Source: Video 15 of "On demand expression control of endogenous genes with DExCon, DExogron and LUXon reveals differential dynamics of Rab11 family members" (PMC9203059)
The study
The authors insert a doxycycline (dox)-responsive promoter, TRE3GS, plus a fluorescent tag at Rab11 family genes (DExCon). Adding a degron, miniIAA7, is designed to make the protein degradable with auxin (IAA) (DExogron). Rab11 proteins regulate vesicle trafficking.

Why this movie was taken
It follows expression and degradation over time in living A2780 human ovarian cancer cells. Green is mNeonGreen-Rab11a, red is mCherry-Rab11b; channels are merged. Three panels show TRE3GS-mNeonGreen-Rab11a / TRE3GS-miniIAA7-mCherry-Rab11b cells: top left, 24 h dox pre-induction, labelled 250 ng/ml dox and 100 µg/ml IAA; top right, 250 ng/ml dox from time 0, no IAA; bottom right, neither drug. Bottom left: untreated conventional knock-ins under the endogenous promoters, for comparison. Incucyte, 20×, every 30 min for 49 h; clock in each panel. Scale bar 200 µm. Fluorescence is labelled autoscaled.

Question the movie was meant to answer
How do the green and red signals in each panel change over time, and how do they compare between treatments?

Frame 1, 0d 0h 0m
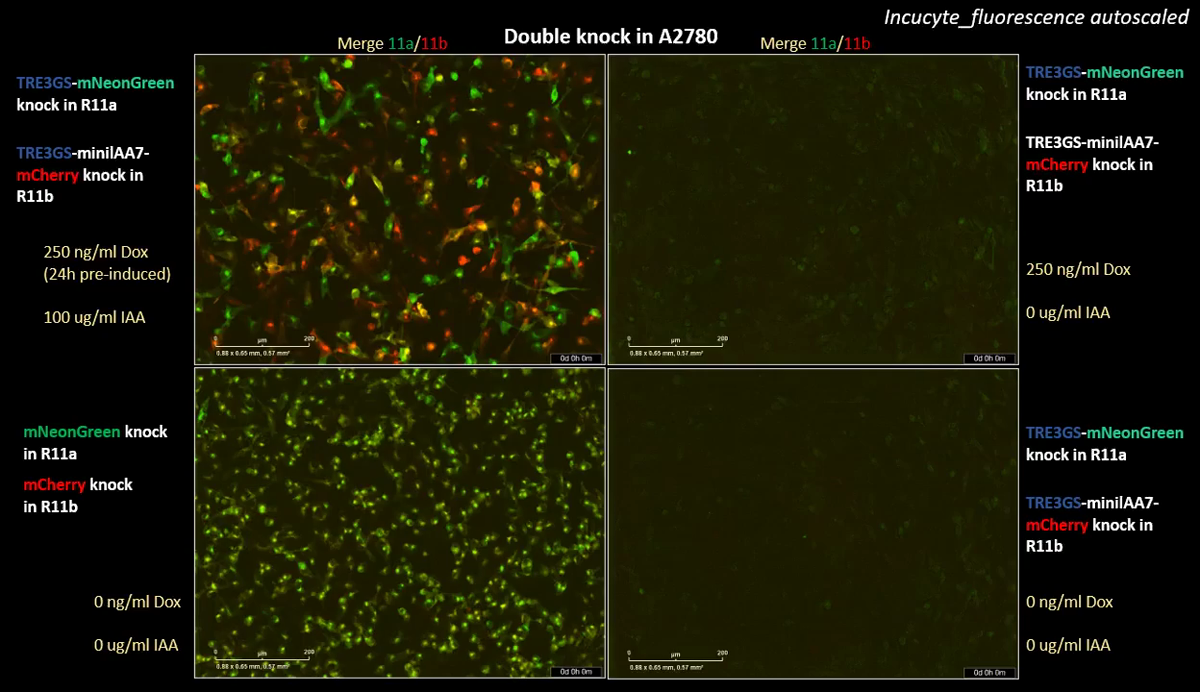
Rab11a and Rab11b are closely related small GTPases that cycle between cytosol and membrane. GTP-bound Rab11 on recycling endosomes recruits effectors and motors that return cargo to the cell surface. In the DExCon cells, TRE3GS takes control of both genes, so their tagged Rab11 should be made only when dox lets a Tet transactivator bind the promoter. Only Rab11b carries miniIAA7: IAA should dock it onto an auxin-receptor F-box protein, presumably co-expressed here, for ubiquitination and proteasomal destruction. The movie therefore tests how fast induction builds both proteins, and whether auxin removes Rab11b while sparing Rab11a despite continuing dox.

After 24 h of dox, the pre-induced cells are loaded with both proteins, but unevenly: neighbours range from mostly mNeonGreen-Rab11a to mostly mCherry-Rab11b, with mixed cells between, so the two loci respond differently from cell to cell. Signal fills many elongated cell bodies, probably because abundant Rab11 spills beyond endosomes. The endogenous-promoter cells are more uniform, with both tags concentrated in a compact spot, probably the perinuclear recycling compartment. Cells just given dox and untreated cells are both nearly dark, so TRE3GS is essentially off; their faint haze could be leak or autofluorescence. Autoscaling makes brightness an unsafe measure of protein amount between panels.

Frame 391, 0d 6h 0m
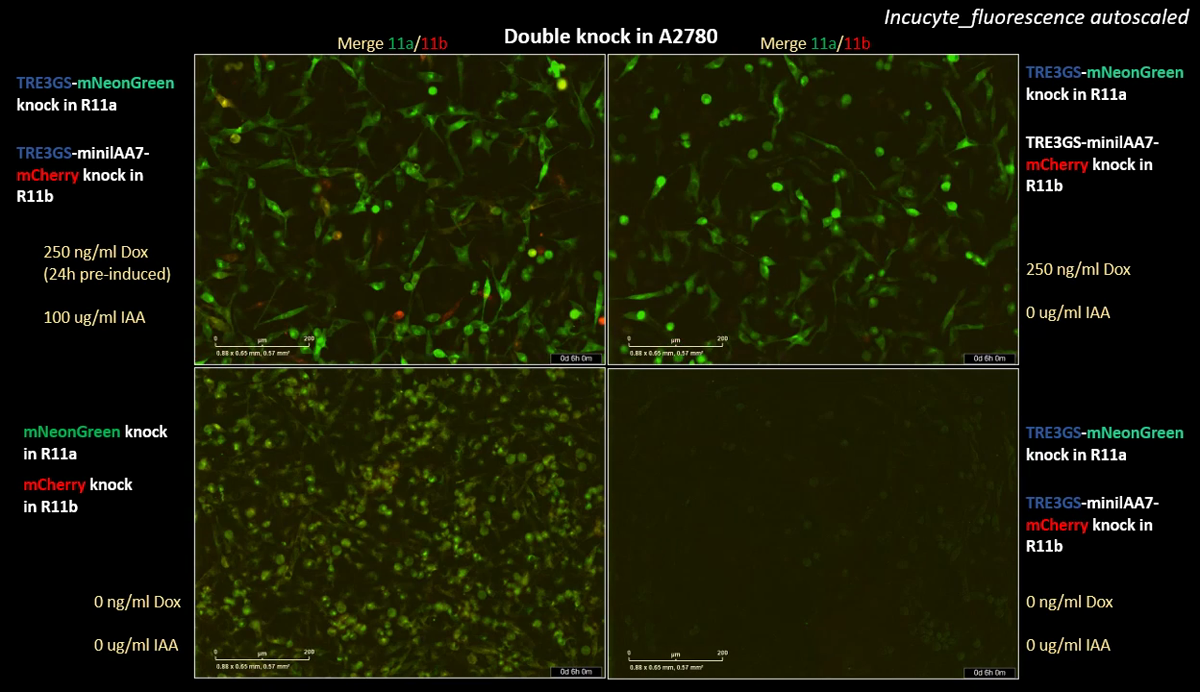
Auxin is now clearing Rab11b while sparing Rab11a. In the pre-induced cells, mCherry-Rab11b falls by about half in the first 2 h and to roughly 15% of its starting signal by 6 h, when it is left in only scattered cells, while mNeonGreen-Rab11a persists. This fits proteasomal removal of the degron-tagged protein outpacing continued dox-driven synthesis. Holdout cells probably began with more Rab11b or have less of the F-box receptor.

In newly induced cells, Rab11a appears faintly around 2 h, clearly in a few cells by 3 h, and in many by 4–6 h. The lag covers transactivator binding, transcription, translation and fluorophore maturation. Rab11b is not yet evident there even without IAA, so it either accumulates more slowly or, carrying mCherry, is detected less readily. Cells without dox stay dark, so leak is low.

The endogenous-promoter cells lose their compact spots within the first half hour, and both tags then fill broader cell shapes. The spots were only about 6 µm across, smaller than a rounded cell, so a perinuclear pool dispersing as the culture settles is plausible, although a focus change after the first scan could contribute.

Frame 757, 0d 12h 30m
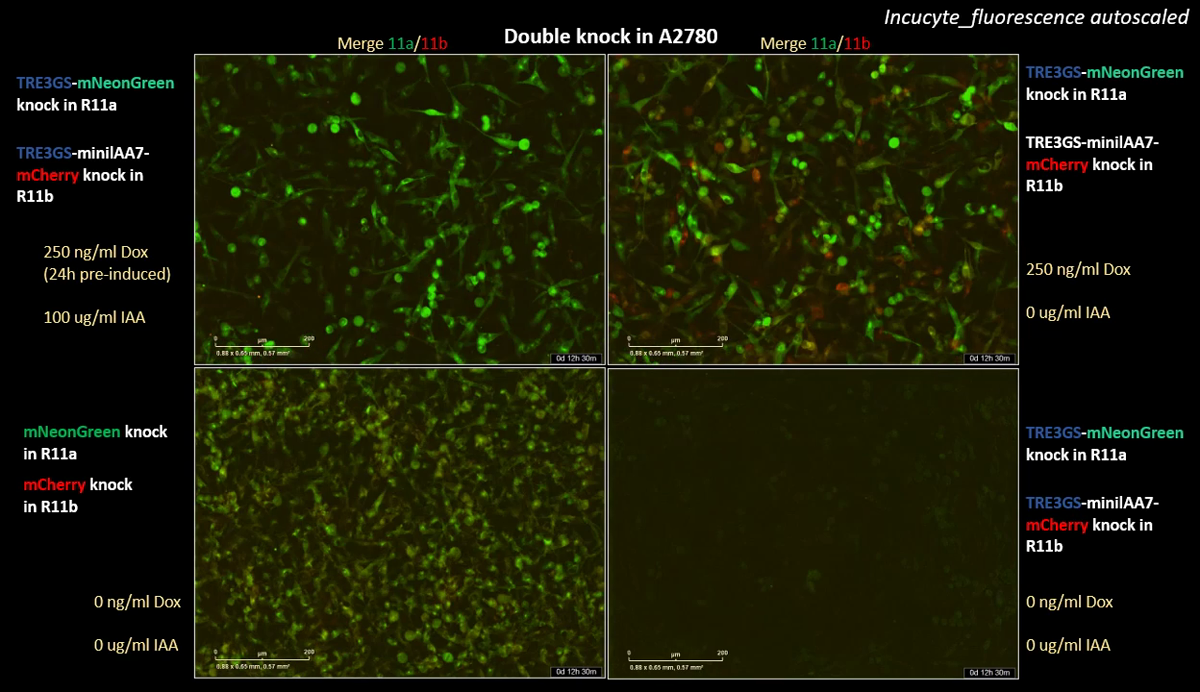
Auxin-driven clearance of Rab11b is now essentially complete. In the pre-induced cells, the last bright mCherry-Rab11b holdouts dim through 7–9.5 h, and by about 11 h only some 5% of the starting signal is left, in a few scattered bodies, so most cells were slow to degrade it rather than resistant. Rab11a keeps its level, so the loss is specific to the degron-bearing protein. Rab11b does not rebound with dox still listed, suggesting that new copies are destroyed about as fast as they are made.

Without auxin, newly induced cells do the opposite: Rab11b emerges in a few cells by about 7–7.5 h, in many by 9 h, and is obvious by 12.5 h, roughly 5–6 h behind Rab11a. In a sister line from the same study whose Rab11b has no degron, mCherry appears equally late, and where both tags sit on Rab11b the mNeonGreen version also comes up hours before the mCherry one. The delay therefore follows the tag more than the gene or the degron. Reported half-times of maturation are similar (10 and 15 min) but mCherry is about six times dimmer (PMC7001971), so poorer detection is the likeliest main cause.

Uninduced cells remain almost dark, and endogenous-promoter cells keep both tags.

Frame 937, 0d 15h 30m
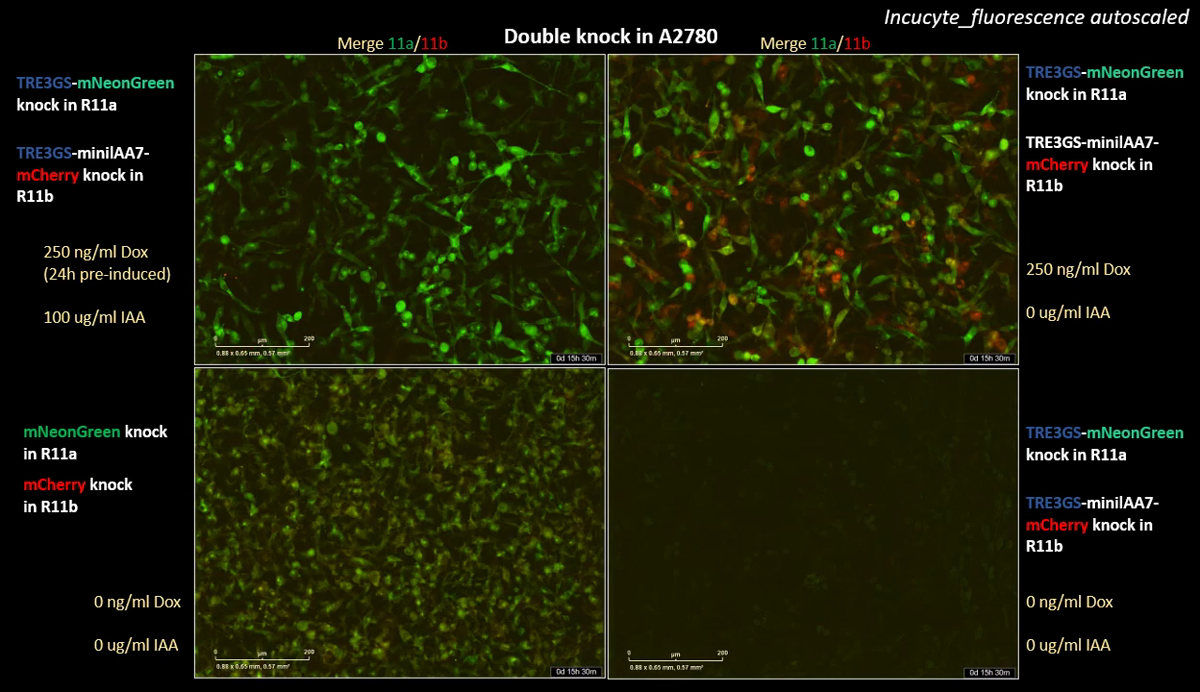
Without auxin, newly induced cells keep building Rab11b quickly: between 12.5 and 15.5 h their mCherry signal above background nearly doubles across the field, in rounded and broadly spread cells, alongside many that stay mostly mNeonGreen-Rab11a. Rab11a is still rising too. Synthesis therefore outpaces loss, so any auxin-independent degron turnover is not enough to prevent accumulation. Cells rich in Rab11b but poor in Rab11a have clearly responded to dox, so their imbalance probably arises at the individual loci, through chromatin state or the number of tagged alleles, or from differences in protein turnover, rather than from failed drug uptake.

The auxin-treated cells show no Rab11b recovery, with only a few faint mCherry bodies left, yet their total Rab11a signal starts to climb. That net gain needs new synthesis, so dox is still driving transcription, and the absence of Rab11b supports its continuing destruction.

Uninduced cells remain almost dark. The brightest endogenous-promoter cells dim while the signal summed over the field holds, so they are probably flattening and spreading their protein rather than losing expression.

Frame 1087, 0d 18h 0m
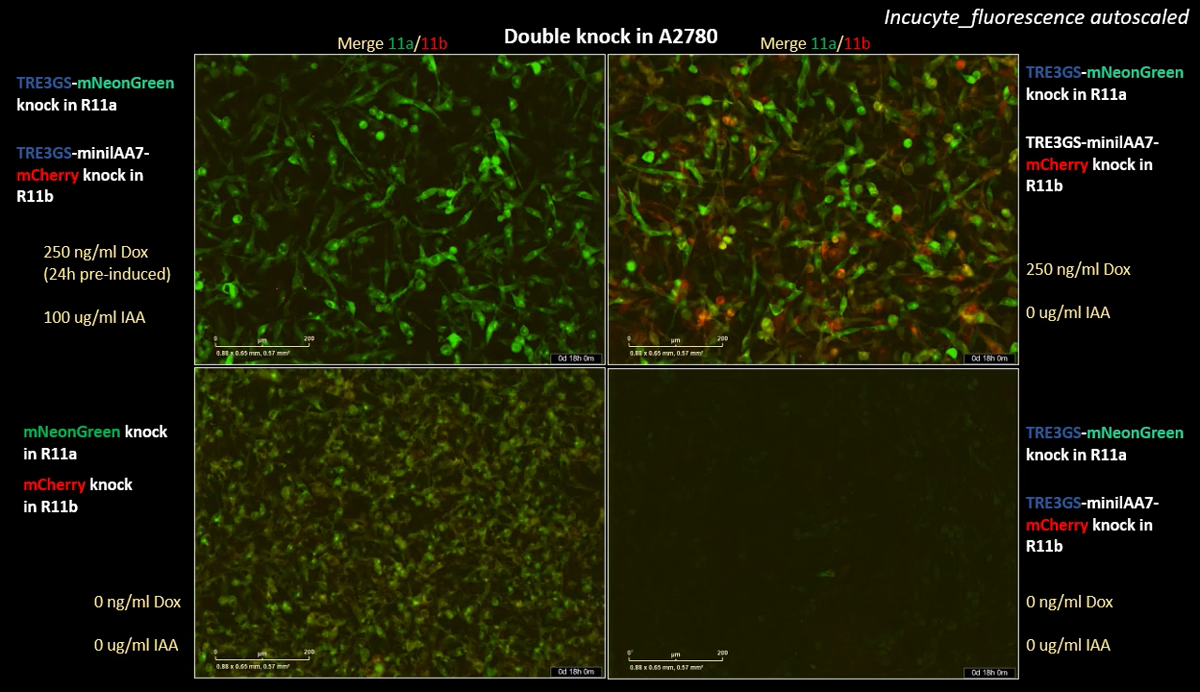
Newly induced cells are still building Rab11b in the absence of auxin, and this interval extends the earlier trend rather than starting a new phase. By 18 h, mCherry-Rab11b is up by about another third over the field, is more apparent in elongated and spread cells as well as rounded ones, and more cells carry both tags. The population increasingly resembles the mosaic that the pre-induced cells showed after 24 h of dox. This second induction has therefore reproduced the uneven Rab11a/Rab11b balance, making it more likely a property of the two loci than an accident of one culture. Many cells remain mostly mNeonGreen-Rab11a, so Rab11b is still catching up or is poorly expressed in them.

Under auxin, Rab11b shows no recovery beyond a few faint bodies and Rab11a holds its higher level, so degradation is still working 18 h in.

Without dox, an isolated cell shows faint mNeonGreen-Rab11a across successive time points, probably rare promoter leak, although autofluorescence is possible; its neighbours stay nearly dark. Endogenous-promoter cells keep both tags, with little clear change.

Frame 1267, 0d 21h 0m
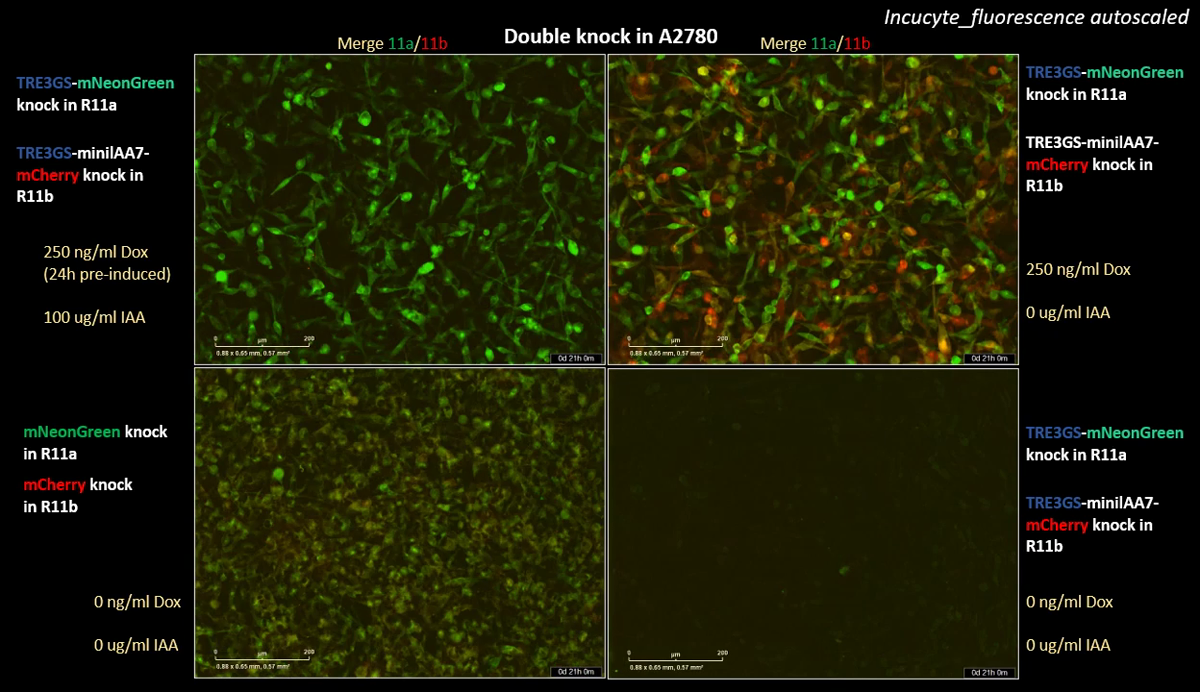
The newly induced cells are still accumulating Rab11b, with no sign of slowing: from 18 to 21 h, mCherry gains about another 30% above background, at much the same pace as in the preceding hours, and Rab11a also rises. Synthesis therefore still exceeds degradation and dilution by growth, and because the field is also filling with cells, part of the gain may be extra cells rather than more protein in each. Strongly Rab11a-biased and Rab11b-biased cells still sit side by side, so more time has not evened out the two loci.

Under auxin, Rab11b is absent from nearly all cells while Rab11a persists. These cells keep migrating and changing between elongated and rounded shapes, and some rounded ones sit in pairs, possibly after division. Losing most Rab11b therefore has not visibly stopped their movement, perhaps because Rab11a can cover shared recycling functions. Rounded cells look brightest partly because they are thicker, so their brightness need not mean more expression.

The isolated faint cell without dox persists and shifts position, so it is probably a living, slightly leaky cell. Endogenous-promoter cells keep both tags, with mCherry edging up.

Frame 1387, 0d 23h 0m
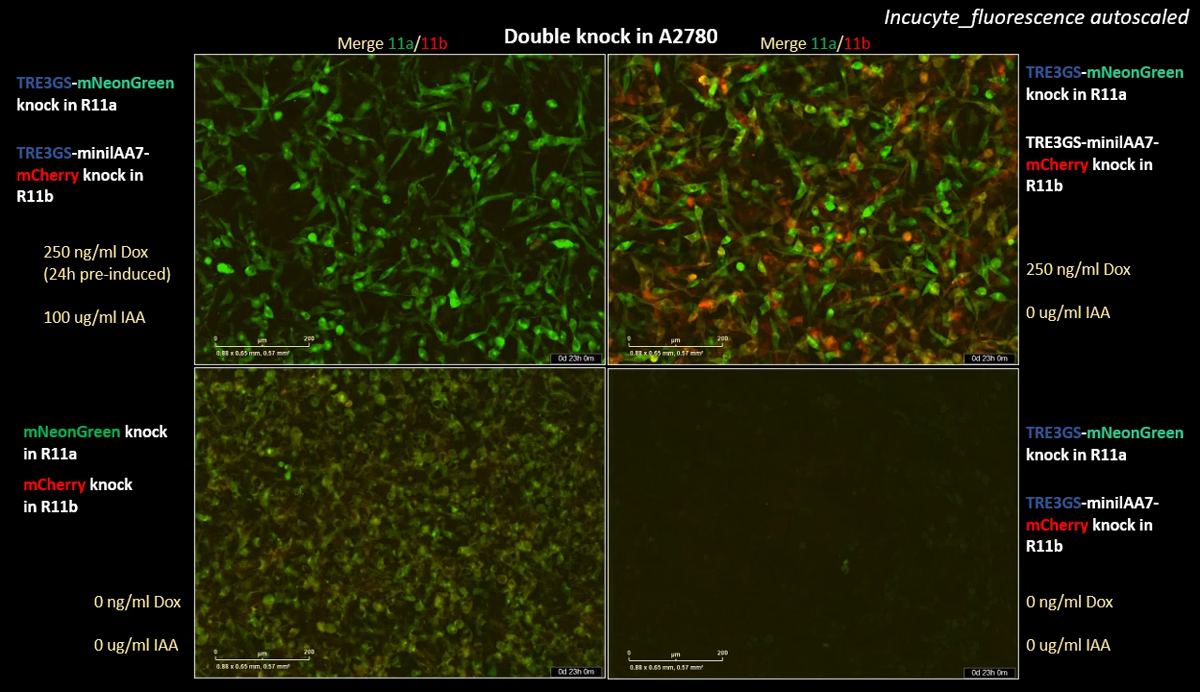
The newly induced cells are still climbing, not settled. From 21 to 23 h without auxin, Rab11b gains a further 10–15% above background and Rab11a edges up as well, so synthesis still exceeds loss. Rab11a-rich and Rab11b-rich cells keep moving past one another while the mosaic persists, as in the pre-induced cells at time 0, so the imbalance belongs to individual cells rather than to patches of culture with different dox exposure.

Under auxin, Rab11b stays absent from nearly all cells while total Rab11a keeps rising in cells that still elongate and migrate, so the selective depletion holds for nearly a day while dox-driven synthesis continues.

Among the endogenous-promoter cells, one spread cell has become a bright round body at 21–21.5 h and is replaced at 22 h by at least three small, unequal bodies that stay compact to 23 h. More than two unequal pieces fit a dying cell breaking up better than an ordinary division. Without dox, the lone faint cell persists and changes shape, while the rest stay nearly dark.

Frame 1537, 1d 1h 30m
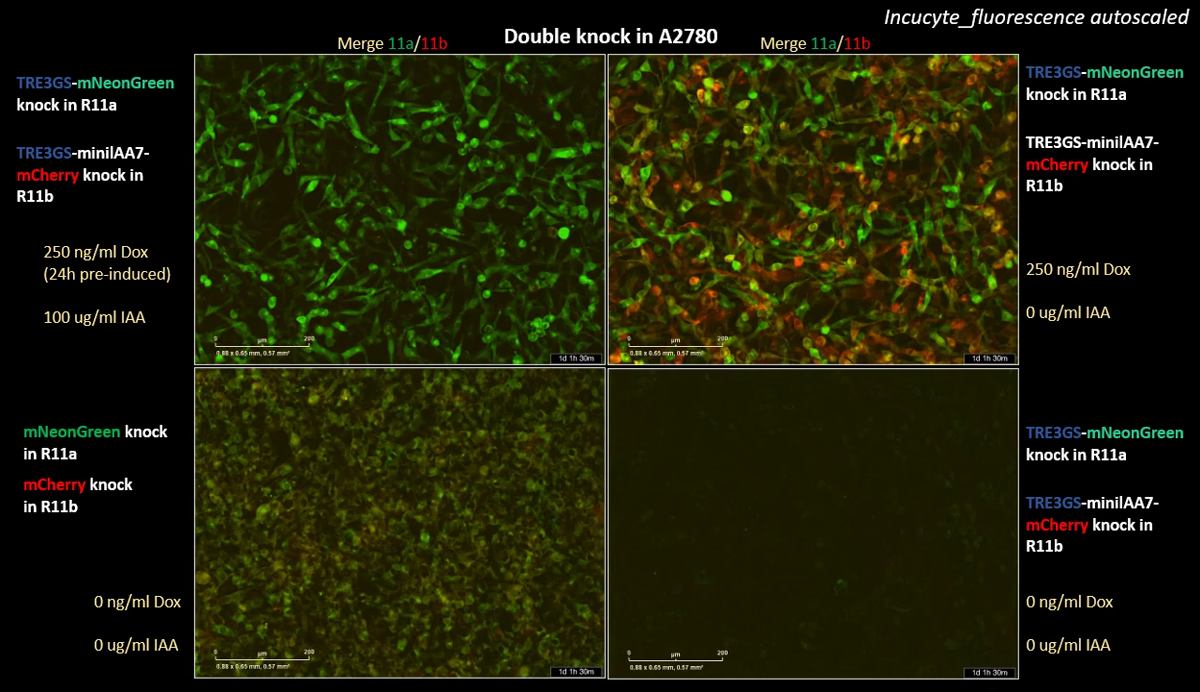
The newly induced cells pass 24 h of dox, the induction time the pre-treated cells had at time 0, and are still gaining Rab11b: mCherry rises about another 10–15% above background between 23 and 25.5 h, while Rab11a rises only slightly. Their field already holds about twice the mCherry signal of the pre-induced culture at the same induction time, probably mostly because these cells are now more crowded. Rab11a-rich, Rab11b-rich and mixed cells remain side by side.

Under auxin, Rab11a reaches about twice its 12.5 h signal over the field, while Rab11b is confined to a few faint bodies. One of these, mCherry-positive without visible mNeonGreen, sits beside a bright Rab11a-rich cell that rounds up by about 24 h and stays round to 25.5 h. Nearby, a cluster of ring-like, Rab11a-bright bodies forms by about 25 h. Mitotic rounding could explain the single cell, and blebbing or crowded rounded cells the cluster. With so few cells affected, neither suggests a general toxic effect of losing Rab11b.

Without dox, the lone leaky cell fades, perhaps by flattening. The small bodies among the endogenous-promoter cells dim by about 25 h without spreading, which further favours death over division.

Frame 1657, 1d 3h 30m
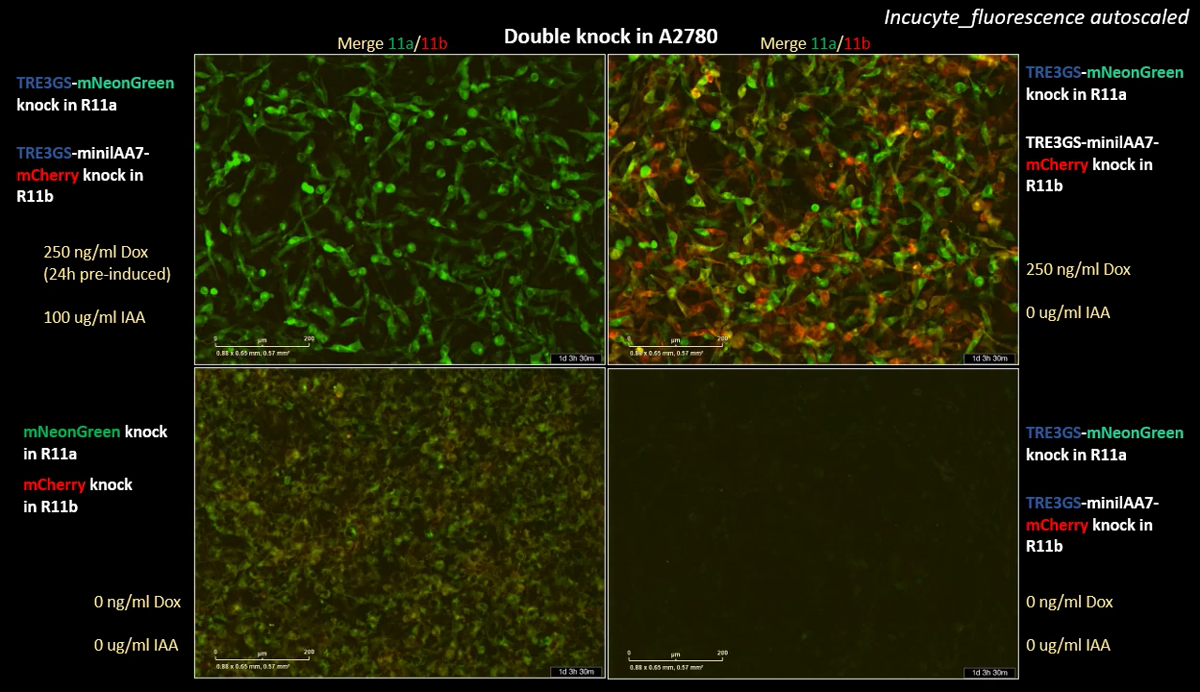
The induced cells continue their slow build-up without entering a new phase. Without auxin, Rab11b rises about another 10% above background between 25.5 and 27.5 h, whereas Rab11a has levelled off, so Rab11b is still catching up. Rab11a-rich, Rab11b-rich and mixed cells still intermingle.

Under auxin, Rab11b is limited to a few faint bodies more than 27 h in, while Rab11a persists in elongated and rounded cells and no longer rises. The bright cell stays round to 26 h, then loses its round outline by 26.5 h and dims by 27 h with no visible cleavage, beside the mCherry-positive body. Its rounding therefore lasted about 2 h and probably ended in respreading. Where the ring-like cluster lay, elongated cells are present by 26 h, so crowded, rounded living cells explain it better than blebbing. Rounded cells, some in pairs, are scattered among spread ones, as they are without auxin, so rounding is not clearly linked to Rab11b loss.

Without dox, the lone faint cell is small and close to background, and leak remains minimal. Endogenous-promoter cells keep both tags, mCherry still edging up.

